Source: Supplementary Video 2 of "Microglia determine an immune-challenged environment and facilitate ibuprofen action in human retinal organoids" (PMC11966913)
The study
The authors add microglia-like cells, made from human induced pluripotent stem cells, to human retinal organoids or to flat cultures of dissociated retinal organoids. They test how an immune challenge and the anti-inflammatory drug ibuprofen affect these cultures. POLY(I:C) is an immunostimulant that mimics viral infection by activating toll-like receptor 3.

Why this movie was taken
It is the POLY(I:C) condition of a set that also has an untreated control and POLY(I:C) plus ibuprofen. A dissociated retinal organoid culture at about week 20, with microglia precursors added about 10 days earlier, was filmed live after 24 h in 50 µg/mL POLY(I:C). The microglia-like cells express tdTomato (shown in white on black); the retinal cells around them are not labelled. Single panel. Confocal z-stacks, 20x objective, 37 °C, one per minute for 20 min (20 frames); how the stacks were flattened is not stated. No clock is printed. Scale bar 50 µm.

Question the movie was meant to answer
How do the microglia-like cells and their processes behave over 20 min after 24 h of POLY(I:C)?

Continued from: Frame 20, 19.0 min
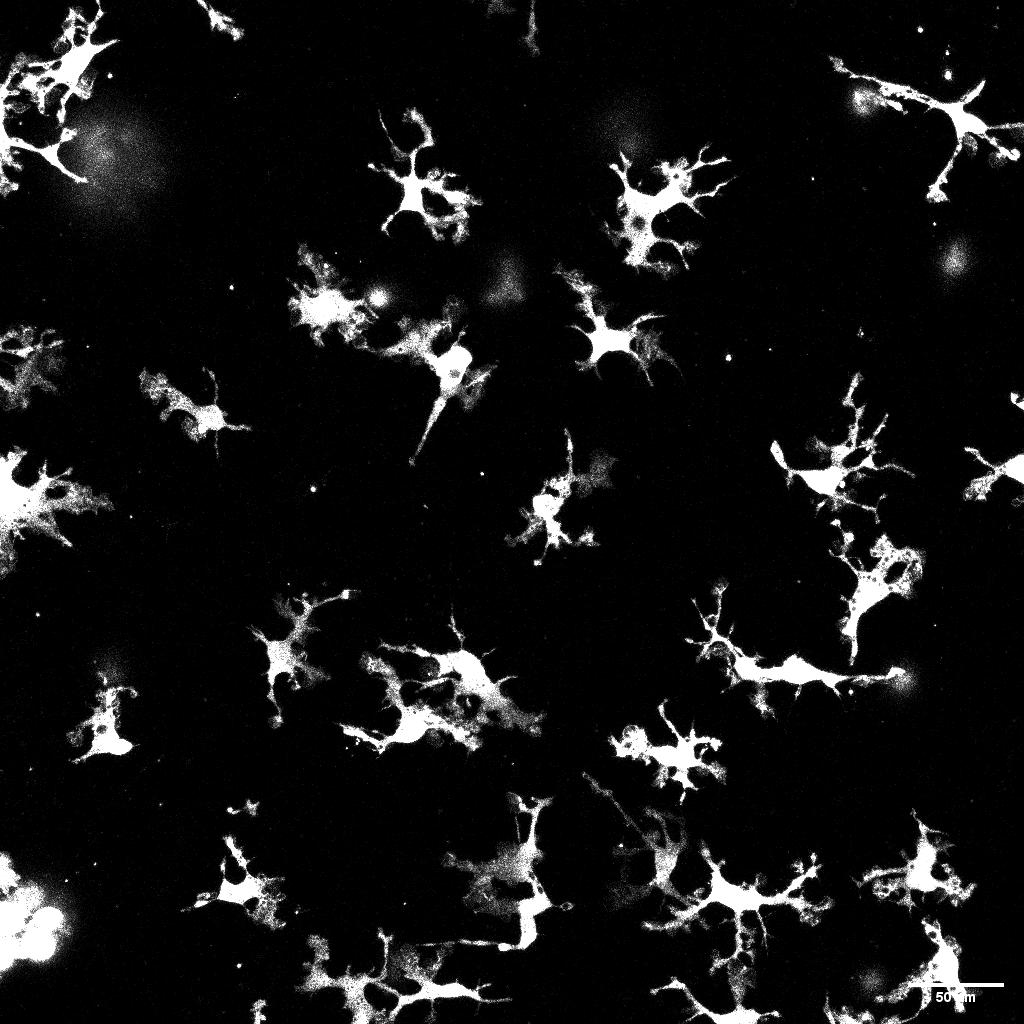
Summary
The microglia-like cells hold territories among unlabelled retinal cells and explore with short-lived processes, which tdTomato reveals by filling the cytoplasm. At 0 min most already combine stout arms, thin spikes and ruffled sheets. By 3–6 min they remodel these, probably by moving branched-actin assembly and contraction around the cell edge: the C-shaped cell withdraws its upper arm, then rebuilds fans there by 9 min. Between 6 and 12 min several sheets narrow into arms, one about 40 µm long. At 15 min the former bow-shaped cell closes a loop that opens again by 16 min, and a straight spike that had persisted collapses between 17 and 18 min. Contacts are also provisional: right of centre one cell withdraws a 40 µm arm over the first 6 min while its neighbour advances onto it, and that neighbour's arm is apart at 15–16 min, touches again by 17–18 min and ends short at 19 min. About half the bodies stay within 10 µm of their starting places; about a third shift 20–28 µm, partly by reshaping. No uptake is demonstrated.

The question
After 24 h of POLY(I:C), the cells remain highly dynamic. They extend, ruffle, branch and retract processes throughout, often by about 20 µm in two to three minutes, while their bodies move much less. They show no slowing, general rounding or collective migration: the share of labelled area that changes each minute is the same early and late. The movie answers the descriptive question clearly: compare 0, 6, 12 and 19 min for turnover, 14, 15 and 16 min for the loop, and 17 and 18 min for the spike. It answers the wider question only partly. In the untreated and ibuprofen movies, one field each, cells also rebuild their edges every minute, gaining and losing about 19–20% of their labelled area compared with 16–18% here. This movie is displayed closer to saturation, which alone could cause that difference, so no clear effect of POLY(I:C) on motility follows. One-minute sampling and flattened depth also hide fast events and make contacts uncertain.

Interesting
First, a lower-left cell leaves a tdTomato-positive piece, about 10 µm across, where its upper arm tip had been. The piece is separate by 2 min, stays in place, and from 13 min puts out and reshapes its own thin process. It could be shed, still-active cytoplasm or a tethered tip. I am confident it persists and remodels but unsure of its nature; a nuclear and membrane label with faster, finer z-stacks would test for a thread.

Second, cells may test objects without taking them up. An arm forks around a bright knob at 16–17 min and withdraws by 19 min, and the lower-left cell keeps its processes around a fixed, round unlabelled space of about 10 µm from about 10 min to the end. Both resemble phagocytic cups, but depth is uncertain; labelled retinal cells and dead-cell dyes would show whether these are targets. The C-shaped cell's persistent dark spaces may be phagosomes, macropinosomes or degradative vacuoles, which LAMP1 staining and dextran uptake would separate.

Third, contacts affect partners unequally: the C-shaped cell retracts about 20 µm after meeting a neighbour, and in the right-hand pair one cell withdraws while the other advances. Contact repulsion may depend on the site or partner. Confidence is low because depth overlap can mimic touching and arms also retract without contact; two-colour mosaic cultures imaged in 3D could compare retractions after contact with spontaneous ones.

